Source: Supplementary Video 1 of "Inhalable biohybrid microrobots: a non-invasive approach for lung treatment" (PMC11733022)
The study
The authors use the single-celled green alga Micromonas pusilla (strain CCMP 1545; ellipsoid body about 1.2 µm, one flagellum), which they call an "algae robot", as a possible drug carrier. They aerosolize it with a nebulizer for inhalation by mice and test how it behaves before and after.

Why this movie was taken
It is part of the basic description of the algae, apparently before nebulization, in several liquids at 22 °C. The frames look like greyscale brightfield, with no fluorescent marker evident. The on-screen title names the medium: it is "L1-Si culture medium" (the medium the algae are grown in) in the first frame and "Simulated Lung Fluid" in the last, so clips appear to be shown one after another. A clip in 1× PBS buffer may come between them, but this is not confirmed. A change of title means a different sample, not a change over time. Motility videos in the paper were taken with 20× or 40× objectives. Scale bar 20 µm; frame interval and playback speed are not stated.

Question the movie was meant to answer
How do the algae behave in each medium, and does their movement differ between media?

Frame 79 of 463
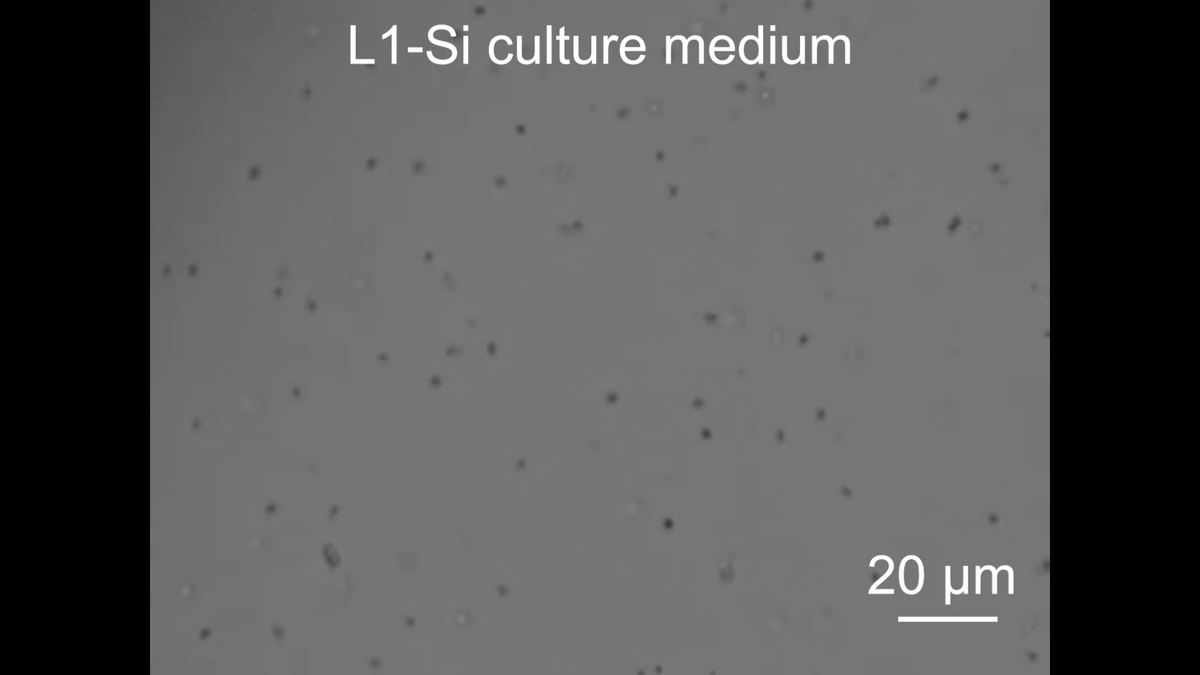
Each small dark body is a single *Micromonas pusilla* cell, a marine green alga that packs a nucleus, a chloroplast and a mitochondrion into about 1.2 µm. It has no cell wall, only a plasma membrane. Earlier work on this species shows that it swims with an unusual flagellum: dynein-bearing outer doublets fill only a short base, while the central microtubule pair extends far beyond them and rotates like a propeller. That motor needs ATP from the mitochondrion and chloroplast, as well as intact ion balance across the membrane.

The experiment asks whether this swimming differs between media. L1-Si is a seawater-based growth medium, so this clip is the baseline; simulated lung fluid is probably far less salty, and wall-less cells could swell or lose ion balance there.

Here the population is dispersed, mostly as single cells, with sharp and faint, defocused ones showing that cells occupy different depths rather than all having settled. The few touching pairs could be dividing cells or chance overlaps, and one longer body may be a doublet or a non-algal particle. The lack of widespread clumping fits a healthy suspension, but one frame cannot show swimming, and the flagella are not resolved. Later frames must separate directed swimming from Brownian motion, which is strong at this size, and from drift.

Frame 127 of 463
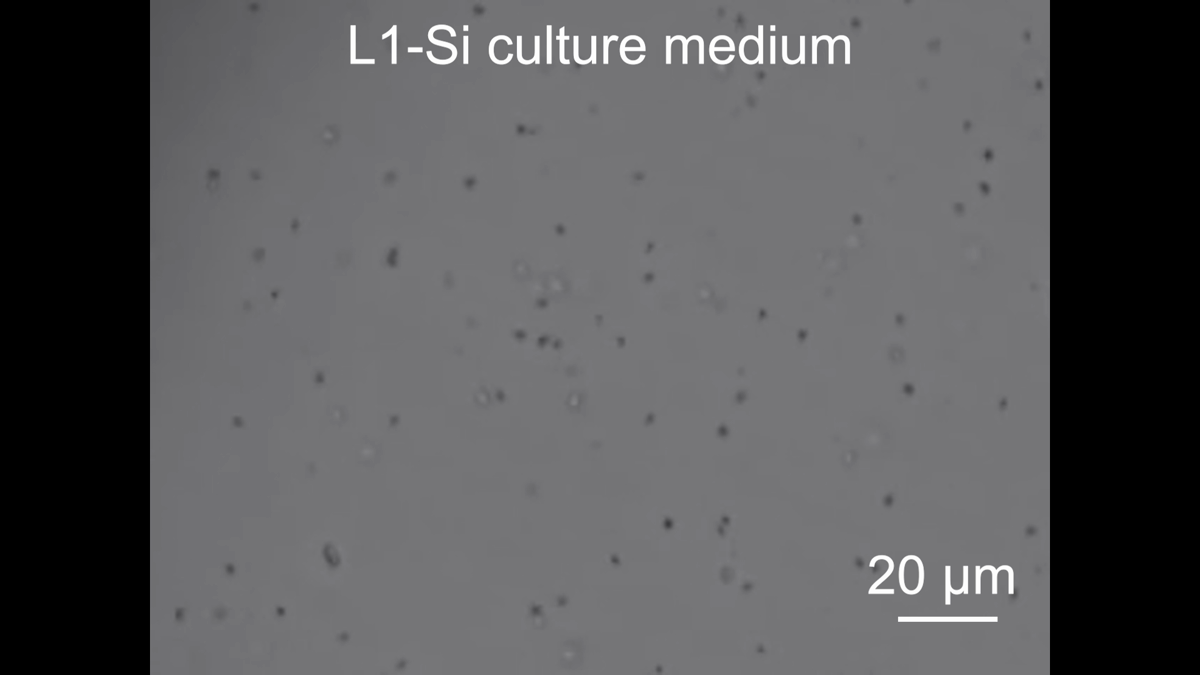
The free algae are swimming in their growth medium, and most of them keep veering the same way. Followed frame by frame they advance about 1.9 µm per movie frame along smooth paths. Just over a quarter of the swimming time is nearly straight and almost half is tightly curved. About twenty paths close a full circle, typically 9–18 µm across, and every one runs clockwise as displayed. Directions cancel across the field, so there is no common drift, and Brownian motion could not give such smooth, one-handed curves. The likely driver is the rotating flagellum, still supplied with ATP. If playback is 30 frames per second, as the labelled two-second tracks in another of the paper's movies suggest, the speed is about 55 µm/s, close to the 58.5 µm/s listed for this species (PMC6634970).

A few bodies hold still, including one dark cell low in the field, one higher up and the longer body. They are probably stuck to the glass, and they rule out stage movement. Sharp and defocused cells keep replacing one another, consistent with swimming through depth. Pairs come and go, so most are passing encounters rather than divisions. The longer body may be an attached doublet or a non-algal particle.

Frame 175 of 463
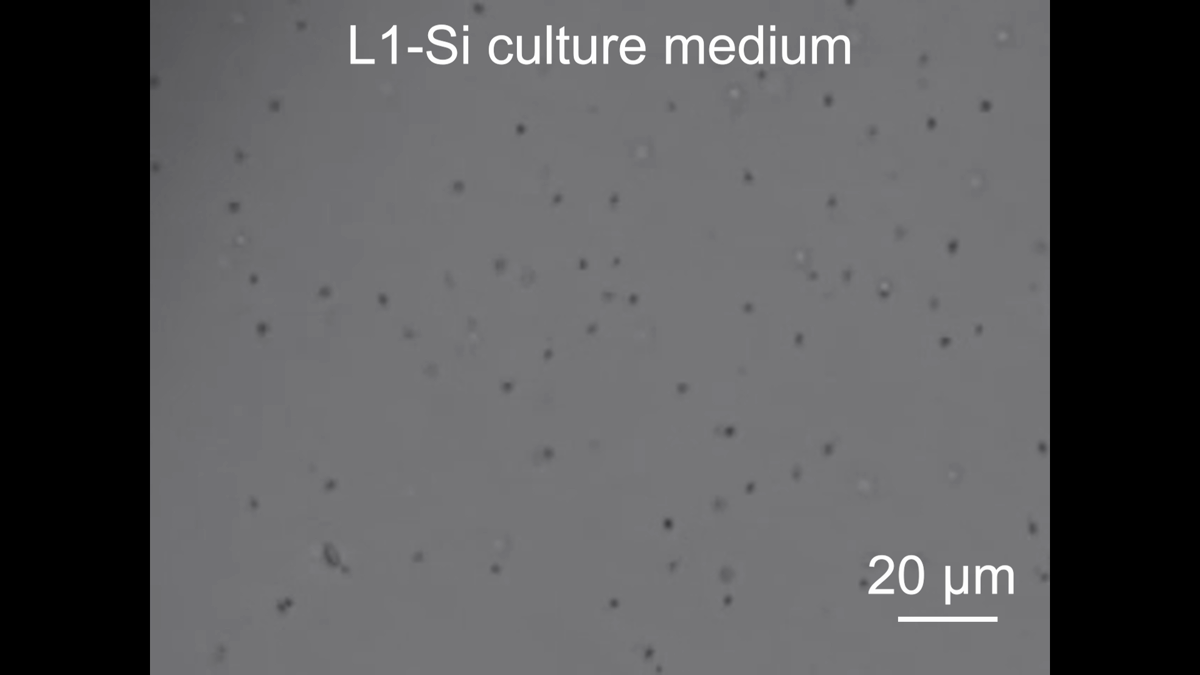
The algae keep swimming at an unchanged pace, about 1.8 µm per frame, and clockwise circling is now plainly a habit of the population rather than of a few cells. Nearly thirty paths close full circles in this stretch, most 8–18 µm across, and none runs the other way. In *E. coli*, a rotating flagellum and counter-rotating body near a solid surface are dragged sideways in opposite directions, which bends the path into circles of one handedness, and the handedness depends on how the fluid slips at that surface (PMC4438609). *Micromonas* may do the same beside the glass. An inherently lopsided flagellar drive is an alternative. The straighter swimmers are then probably cells farther from the surface, though depth was not measured. Cells still spread without a common heading or gathering point, so neither bulk flow nor attraction to a local cue is apparent.

The low dark cell supports the earlier reading of pairs. It stays fixed while neighbours come close and leave, and it is alone at the end, as is the upper stationary cell. These are brief encounters, with no sign of division or lasting adhesion between cells. The fixed cells are probably held by the glass, but their stillness does not show whether they are alive.

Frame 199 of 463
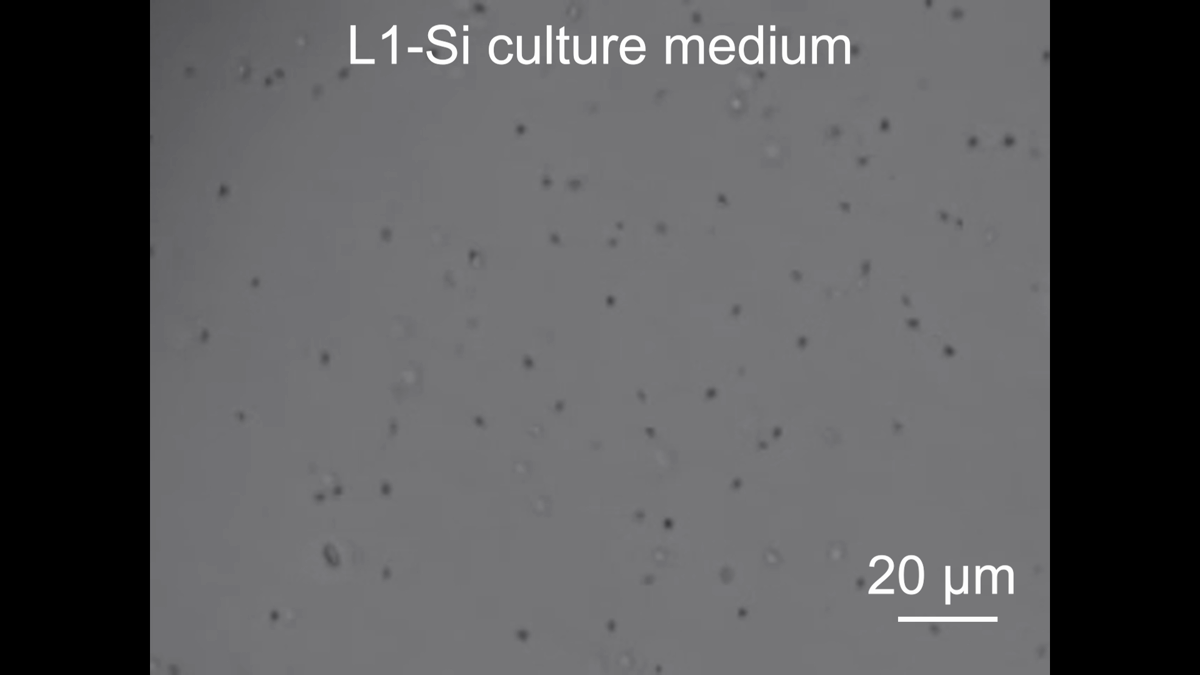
The algae are still circling clockwise in their growth medium, with no slowing by the end of this clip. One dark, in-focus cell in the right half goes out and around a loop roughly 10 µm across, and its neighbours curve the same way. At least ten paths close a full circle even in this short stretch, in about 14–17 movie frames each, while roughly a quarter of the swimming time is still nearly straight. Such steady, repeated turning needs sustained thrust, so these cells are still supplying their flagella with ATP.

Circle size differs from cell to cell. Some cells hold rings 10–12 µm across, others sweep arcs several times wider, and one near the lower left creeps round within only a few micrometres. If the glass causes the turning, this spread would fit cells at different heights above it, but differences in body shape or flagellar thrust would do as well. The firmly attached cells do not move measurably, which offers a useful internal contrast with the swimmers.

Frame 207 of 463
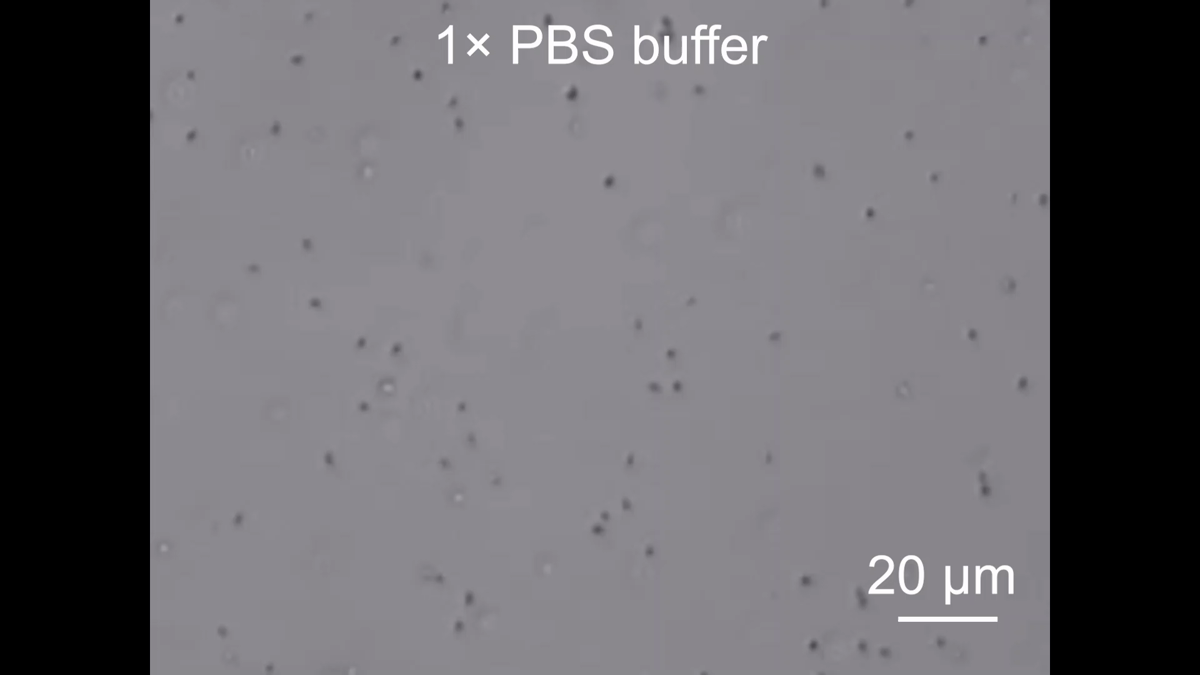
The algae are now a separate sample in 1× PBS, so their new positions and the brighter background say nothing about change over time. This medium is a real osmotic challenge. Standard PBS has roughly 0.3 osmol/L against about 1 for seawater-based L1-Si, and usually lacks calcium and magnesium. Water should enter these wall-less cells, and an ideal osmometer would widen by nearly half unless it shed ions and organic solutes.

Most cells nevertheless remain separate, compact, dark bodies of similar apparent size and number to those in L1-Si, at several focal depths. This argues against mass lysis or clumping, though a swelling of a few tenths of a micrometre could hide in the blur, and the time since transfer is unknown. The few close pairs, including one at the right, may again be passing encounters.

Intact shape does not prove a working flagellum. Later PBS frames must show whether the cells still swim and loop, or only jiggle.

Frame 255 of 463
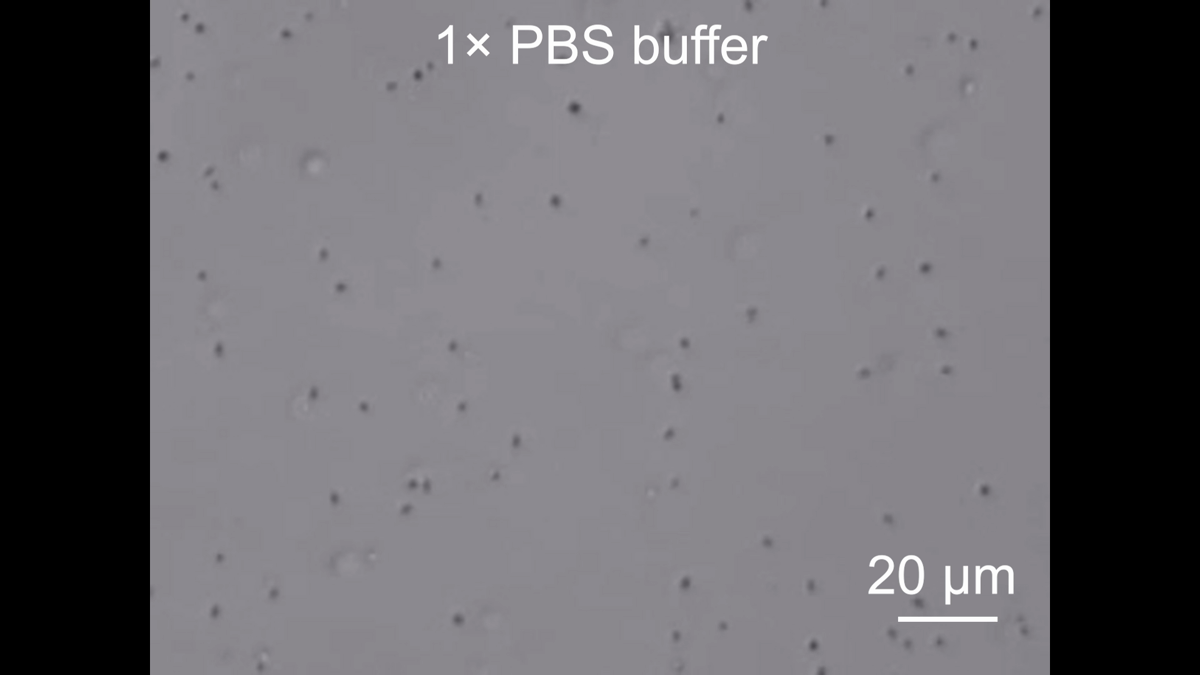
The algae are swimming in PBS as fast as they did in growth medium, so the osmotic drop has not shut down the flagellar motor. Free cells advance about 2.1 µm per movie frame, slightly more than in L1-Si, with no common direction. They circle in the same sense too: about twenty paths close full rings, typically 9–16 µm across, all clockwise. About a third of the swimming time is nearly straight. One dark cell in the upper middle takes up a ring about 10 µm across during this stretch.

Continued swimming implies that these cells still make ATP and control their internal ions. If this PBS lacks calcium and magnesium, movement does not immediately depend on an outside supply, though carry-over from the growth medium is possible. The small speed difference compares one field with one field and is not evidence that PBS stimulates them.

About a dozen cells stay fixed, perhaps more than in L1-Si. They may be adhering or osmotically damaged, but one field cannot separate these from chance. The right-hand pair has separated, leaving its fixed member alone, while a visitor now touches a central fixed cell, again a passing encounter.

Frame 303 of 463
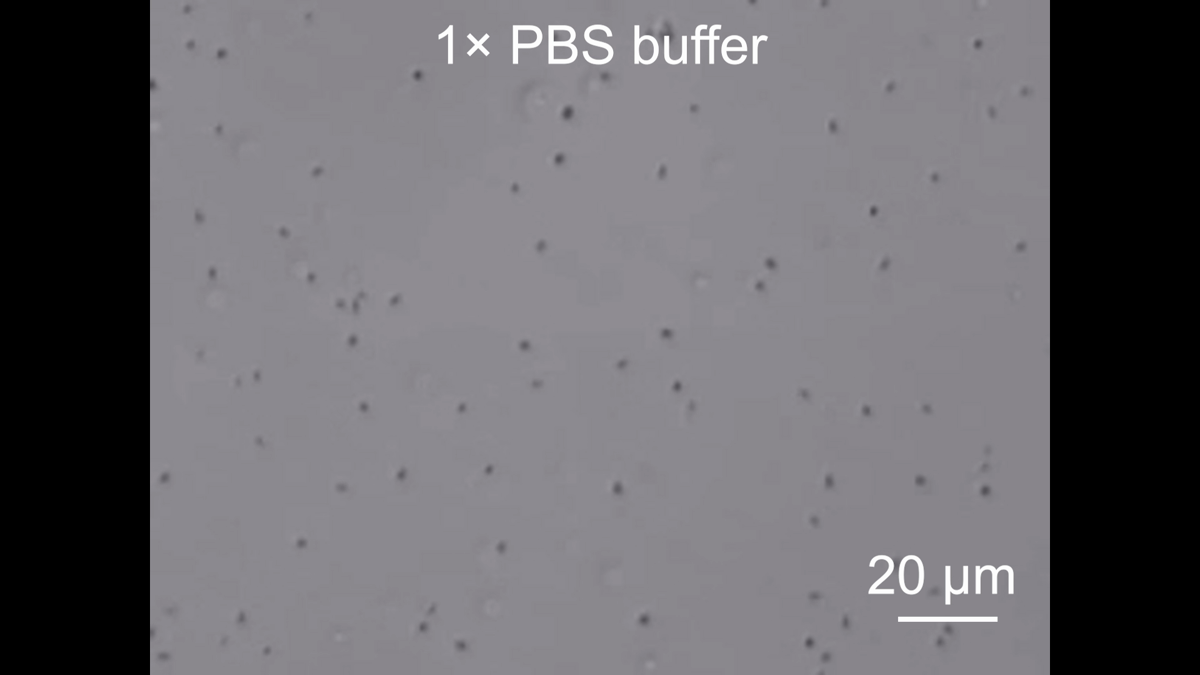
The algae keep swimming in PBS at an unchanged speed, and clockwise circling remains common: about twenty more paths close full rings, mostly 8–13 µm across, with none the other way. The dark cell in the upper middle goes round a ring about 10 µm across roughly every 15 movie frames, with no net progress. Diffusion would not keep it on such a ring, so sustained flagellar thrust beside the glass is the better explanation. A cell below the centre also circles. It leaves one ring, sweeps a wide clockwise arc and settles into another ring about 17 µm away, so its circling is free swimming and not rotation on a tether. Just above the first ring, another cell shifts only about 3 µm to and fro; followed closely, it is turning slowly clockwise in very tight loops.

The fixed cells are largely the same ones as before, so the buffer is not visibly immobilising more cells over this stretch, though slower osmotic harm could be missed. The visitor has left the central fixed cell, and another fixed cell briefly gains and loses a neighbour, as expected for encounters without adhesion.

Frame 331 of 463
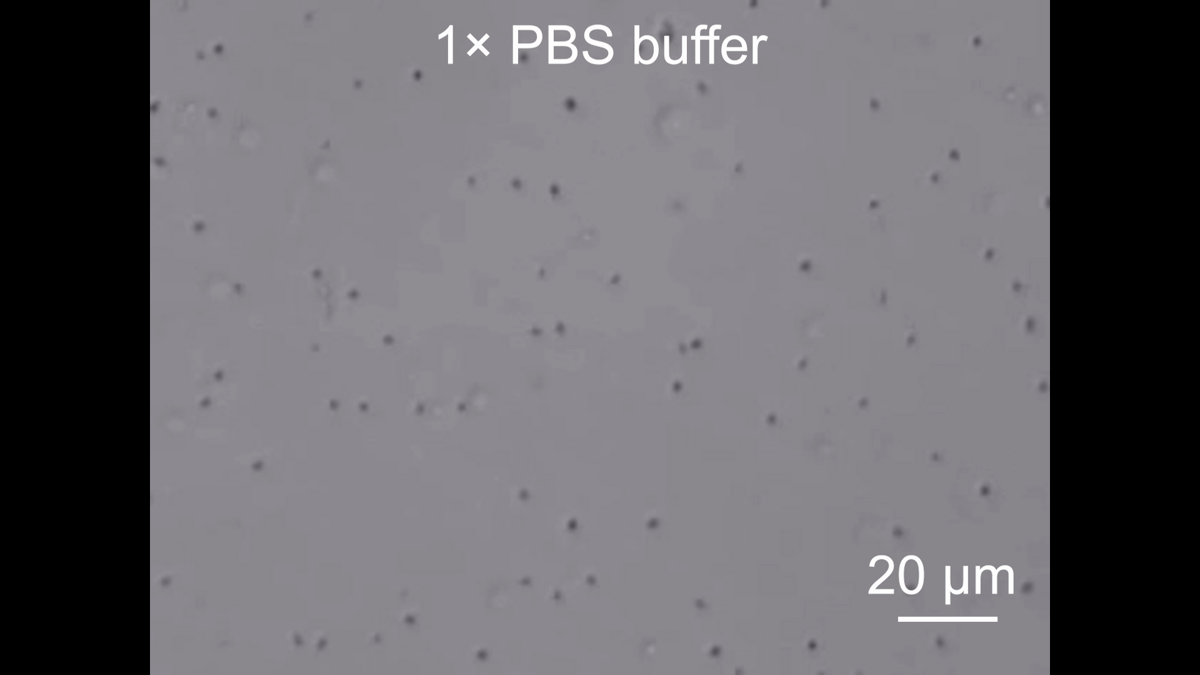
The algae keep circling clockwise in PBS to the end of this clip, as a rotating-flagellum swimmer beside a surface might. The ring swimmer in the upper middle and the one below centre each complete about two circuits, roughly 15–17 movie frames per turn on rings about 10 µm across, and some fifteen paths close a full circle in all, none counterclockwise. At 30 frames per second the ring swimmers would be moving at nearly 60 µm/s. So steady a rate argues for sustained ATP-driven thrust. Just above the first ring, the slow cell is still turning within about 3 µm.

Two attached cells appear to come off the glass. One at the lower left, still through most of the clip, starts to move away as this stretch begins. Another, left of the lower ring, dims and blurs in place for several frames; a sharp cell then leaves from beside its spot, very probably the same one. Stillness therefore need not mean death, and attachment is partly reversible. Most other fixed cells hold their places, with no sign of progressive immobilisation.

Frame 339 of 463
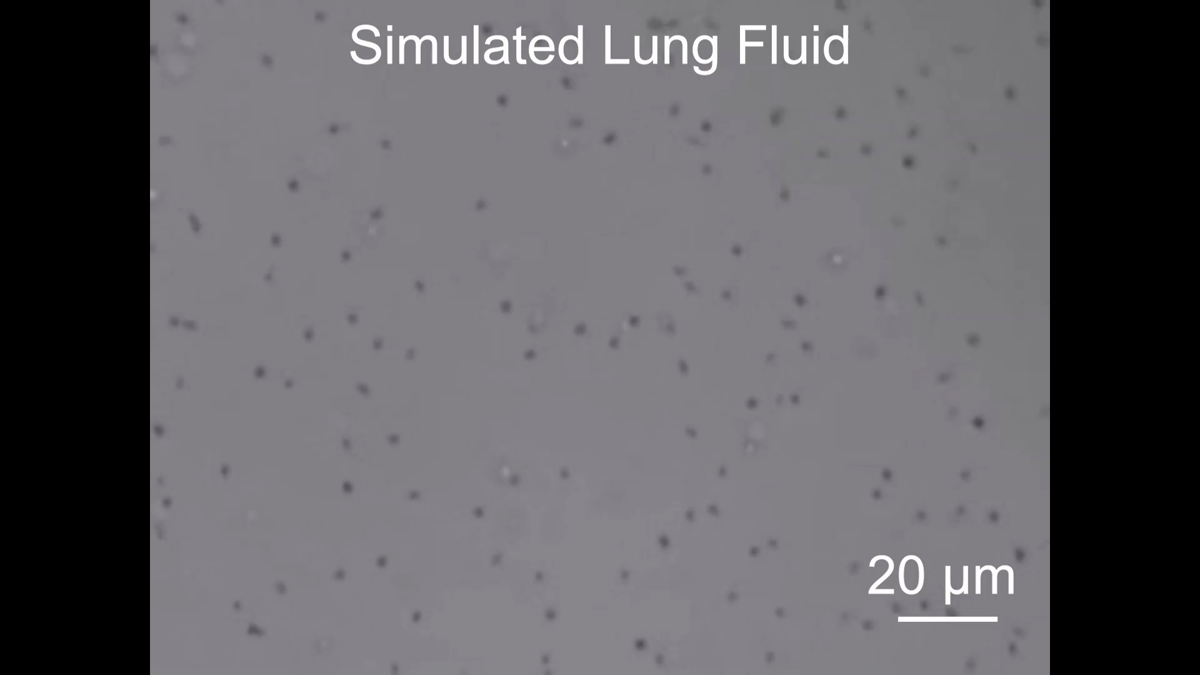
The algae are now a third sample, in simulated lung fluid, so none of these cells continues from the PBS clip. Lung fluid recipes are usually near body osmolarity, about 0.3 osmol/L, so the osmotic drop from growth medium is probably similar to that in PBS. Unlike standard PBS, they commonly add calcium, magnesium, bicarbonate and organic acids, though this recipe is not given. A motility difference from PBS would therefore point more to ions or solutes than to water entry.

The cells remain mostly single, compact and dark at several focal depths, with no burst debris or widespread clumping, so mass lysis is unlikely; slight swelling could be missed. More cells occupy this field than the PBS field, probably reflecting loading or settling, not growth. A few close pairs and elongated bodies, including one at the upper left, could be doublets, encounters or motion blur.

This single view cannot show whether the flagella still drive swimming; later frames must test for displacement and circling.

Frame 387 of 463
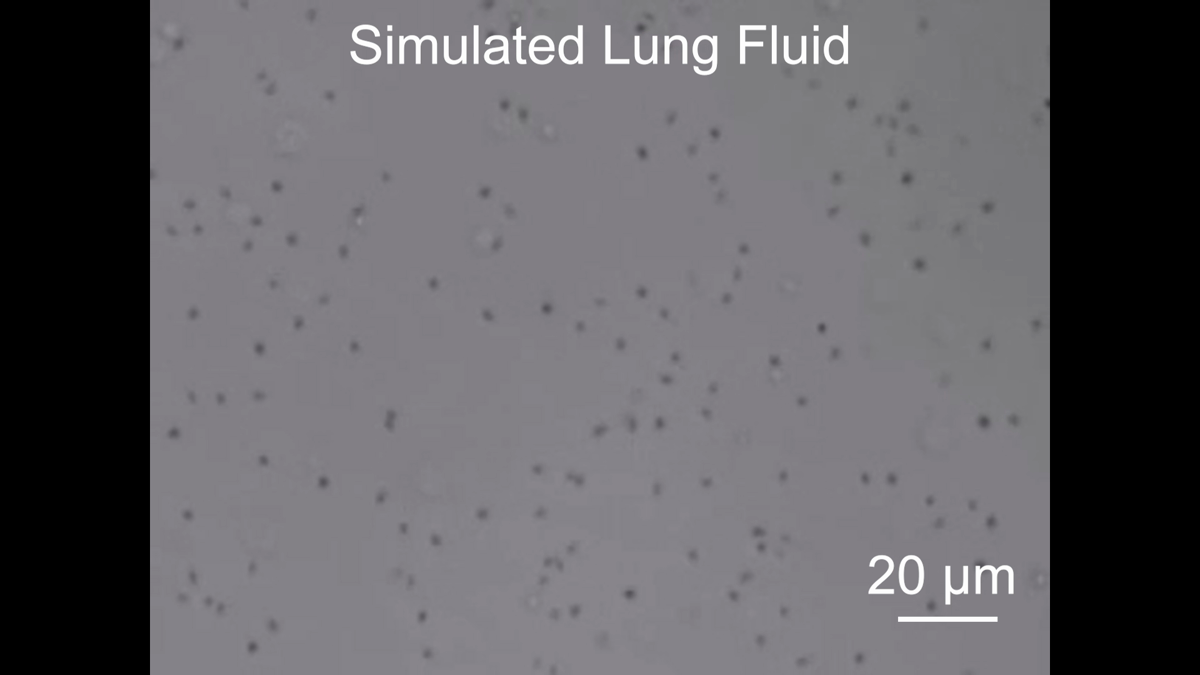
The algae swim in simulated lung fluid, but most of them now turn in much tighter circles than in the other two media. About three quarters of the swimming time is tightly curved, against under half in L1-Si and PBS. Some 85 paths close full circles in this stretch, typically 5–8 µm across and about 14 movie frames per turn, and again all are clockwise. Circling cells cover only about 1.35 µm per frame, while the few straight swimmers make about 2.0, as fast as in L1-Si. The flagellar motor is therefore not generally weakened. In models of flagellated bacteria, surface drag bends the path, so cells swimming closer to the glass would be expected to go slower and turn tighter. That is my best guess here, though a focal plane nearer the glass could also select such cells. One cell in the right half loops about 1 µm across every 7–8 frames, and another jitters within 3–4 µm.

Attachment works both ways. In the right half a cell sits still, then accelerates away within a few frames. In the lower left a circling cell brakes and stops, and one in the upper middle circles once and also stops. Most attached cells creep about 1 µm, too little to explain the swimming.

